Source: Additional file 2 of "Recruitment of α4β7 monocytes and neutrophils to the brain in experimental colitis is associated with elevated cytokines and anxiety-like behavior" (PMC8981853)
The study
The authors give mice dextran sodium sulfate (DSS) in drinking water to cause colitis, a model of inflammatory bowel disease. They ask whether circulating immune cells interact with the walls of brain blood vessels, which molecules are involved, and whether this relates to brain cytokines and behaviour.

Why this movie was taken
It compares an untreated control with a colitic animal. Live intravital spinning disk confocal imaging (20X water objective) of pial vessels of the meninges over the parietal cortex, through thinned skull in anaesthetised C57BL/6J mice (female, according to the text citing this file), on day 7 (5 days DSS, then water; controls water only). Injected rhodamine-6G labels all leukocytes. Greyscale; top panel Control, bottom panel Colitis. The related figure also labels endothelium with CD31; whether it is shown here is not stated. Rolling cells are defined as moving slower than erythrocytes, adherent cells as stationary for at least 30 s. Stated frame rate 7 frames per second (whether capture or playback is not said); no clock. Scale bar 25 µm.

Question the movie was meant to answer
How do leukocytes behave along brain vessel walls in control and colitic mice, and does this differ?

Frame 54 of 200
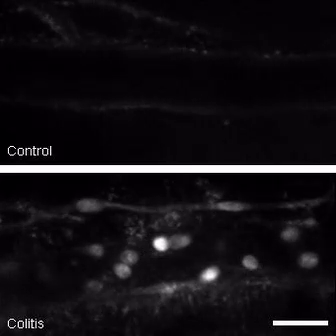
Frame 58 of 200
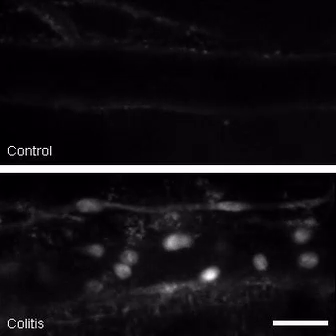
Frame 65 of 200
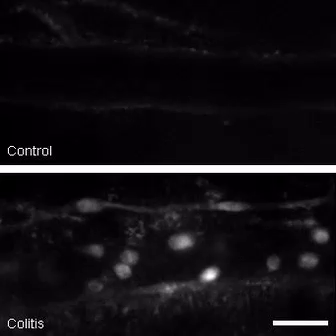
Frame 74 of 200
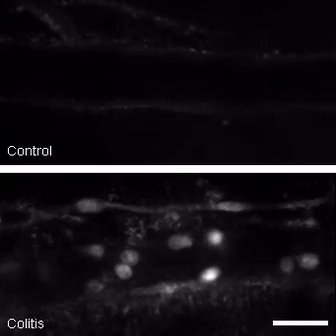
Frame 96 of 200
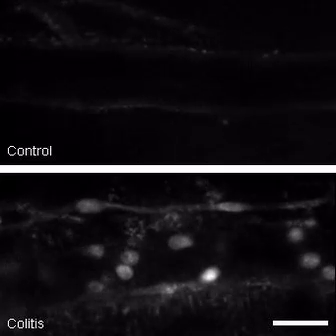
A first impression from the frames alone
Held leukocyte creeps and brightens long before it lets go. Seen: the cell stays nearly fixed to about frame 54, then appears to drift downstream and round its partner by roughly 2 µm up to about frame 121, moving faster by frame 131 and releasing by frames 137-143. It also looks brighter from about frame 58 than at the start. Inference: accelerating creep fits progressive loss of load-bearing bonds, and brightening may mean the cell is rounding up or lifting toward the focal plane. The notes mention only slight pivoting late on. If general, creep could predict which adherent cells will detach. The onset follows the passage of the bright roller over its partner (frames 39-44), but a causal link is speculation.

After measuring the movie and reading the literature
Held white blood cell creeps, then swings free
In a brain surface vessel of a colitic mouse, one seemingly stuck white blood cell slid about one micrometre downstream before swinging past its neighbour and rolling off, but it did not brighten beforehand, and a cell that stayed put slid even further.

The tests needed to show cause (integrin blockade or reporters, local flow, many tracked cells) could not be run, and the available test of creep as a predictor came out against it: 2 of 5 tracked cells that stayed also moved, one by 3.1 µm.

What is seen is modest. Leukocytes arrested on an inflamed wall can let go again. The lower cell of the touching pair sits within 0.1 µm of its place for frames 1-35, then moves downstream after drift correction to 0.64 µm at frame 80, 1.1 µm at 121 and 1.9 µm at 130. That is about half the first reader's distance at frame 121. Its partner also shifts, by about 0.5 µm by frame 130, so relative creep is nearer 0.7 µm at frame 120. The speed dips at frames 81-105 and rises at 106-131. Most of the displacement is abrupt: in frames 131-137 the cell swings about 47° around the partner, against about 17° during the creep (computed; images).

Brightening before release is absent. Core intensity stays at 118-121 up to frame 134 and rises 12% only as the cell leaves, while neighbours fade 7-14%. The impression is one of contrast, and gives no support for rounding up or lifting during the creep.

Comparison cells pull both ways. A slow shift preceded 3 of 3 tracked departures of cells held beside a neighbour: this one, the upper cell of the right-hand pair, and one in Additional file 3, which moved about 0.8 µm relative to neighbours with flat brightness. Only this one had a long still baseline. Three of five staying cells were nearly still; the right held cell and the partner were not. Held cells in Additional file 4 also shifted without release, though drift was not removed there.

The likeliest reading is flow drag on a weak hold that eventually fails. Bond loss is inferred, and crawling is not excluded. The bright roller's contact coincides with a 0.2 µm step, but an unrelated cell wobbled at the same time and release came some 90 frames later.

The source paper counts rolling and adherent cells; Fig. 2, the text passages and the supplement text do not describe this. The nearest opened paper shows that tether breakage makes rolling neutrophils jump and pivot in vitro. What remains new is a small in vivo description, found in none of my limited searches. Timing depends on 7 frames per second being the capture rate.

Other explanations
1. Drift: against, three cells stay within about 0.3 µm after correction. For, the partner moved about 0.5 µm by frame 130, so part may be shared local movement. About 5% as the whole explanation, more as a contributor.
2. No creep, single step at release: against, 1.1 µm by frame 121, or about 0.7 µm relative to partner. For, the large displacement is abrupt at frames 129-137. About 5%.
3. Active crawling or shape change: for, the speed is plausible for crawling leukocytes (established knowledge) and the right held cell creeps without leaving; against, motion is downstream with no visible leading edge. About 25%.
4. Push from the bright roller: for, a 0.2 µm step coincides with contact at frames 36-42; against, an unrelated bright cell shows a transient shift at the same time, glare can bias the fit, and release comes about 90 frames later. Cannot tell; about 10% as a contributor.
5. Rounding or lifting into focus during the creep: against, flat brightness; possible only at release. About 5%.
6. Reported brightening is contrast against fading neighbours (bleaching or focus): about 85%.

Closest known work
Nearest opened: PMC4928115 (passages). Neutrophils rolling on P-selectin in vitro; tethers bear load, each break gives a forward microjump, and cells pivot when load moves to an off-centre tether. Same: failing attachment moves and turns a cell in flow. Differs: subsecond, in vitro, rolling cells, no neighbour. What remains new is only the description of a seconds-long micrometre slip beside a neighbour in pial vessels, in three events.
PMC6699825 (passages opened): flow-driven arrest and proposed integrin deactivation; no pre-release creep in the passages read.
PMC2217554 (opened, search words gave no passages; abstract): Syk needed for sustained leukocyte adhesion.
Not opened, abstracts only: PMC3818079 (chemerin15 induces detachment); PMC7013535 (catch-bond detachment model). PMC2745096 was unavailable.

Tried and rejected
Two-Gaussian fitting failed when rollers passed. Several first track starts locked onto wrong objects and were corrected. The partner track was captured by a roller and redone. The lower-wall window contained the cell itself and was discarded. A left-hand cell held about 2 s that then rolled off brightened strongly (about 140 to 230 by frame 38), but while already moving several µm, so it is not pre-creep brightening. Brightness of the right-pair upper cell was not measured separately. Frame-difference peaks every 21 frames look like video key frames and are too brief to make the trend. The middle-ring track in Additional file 4 lost correlation. My earlier statements that the partner was still, and that the cell turned 95° around it, were wrong and are corrected here.

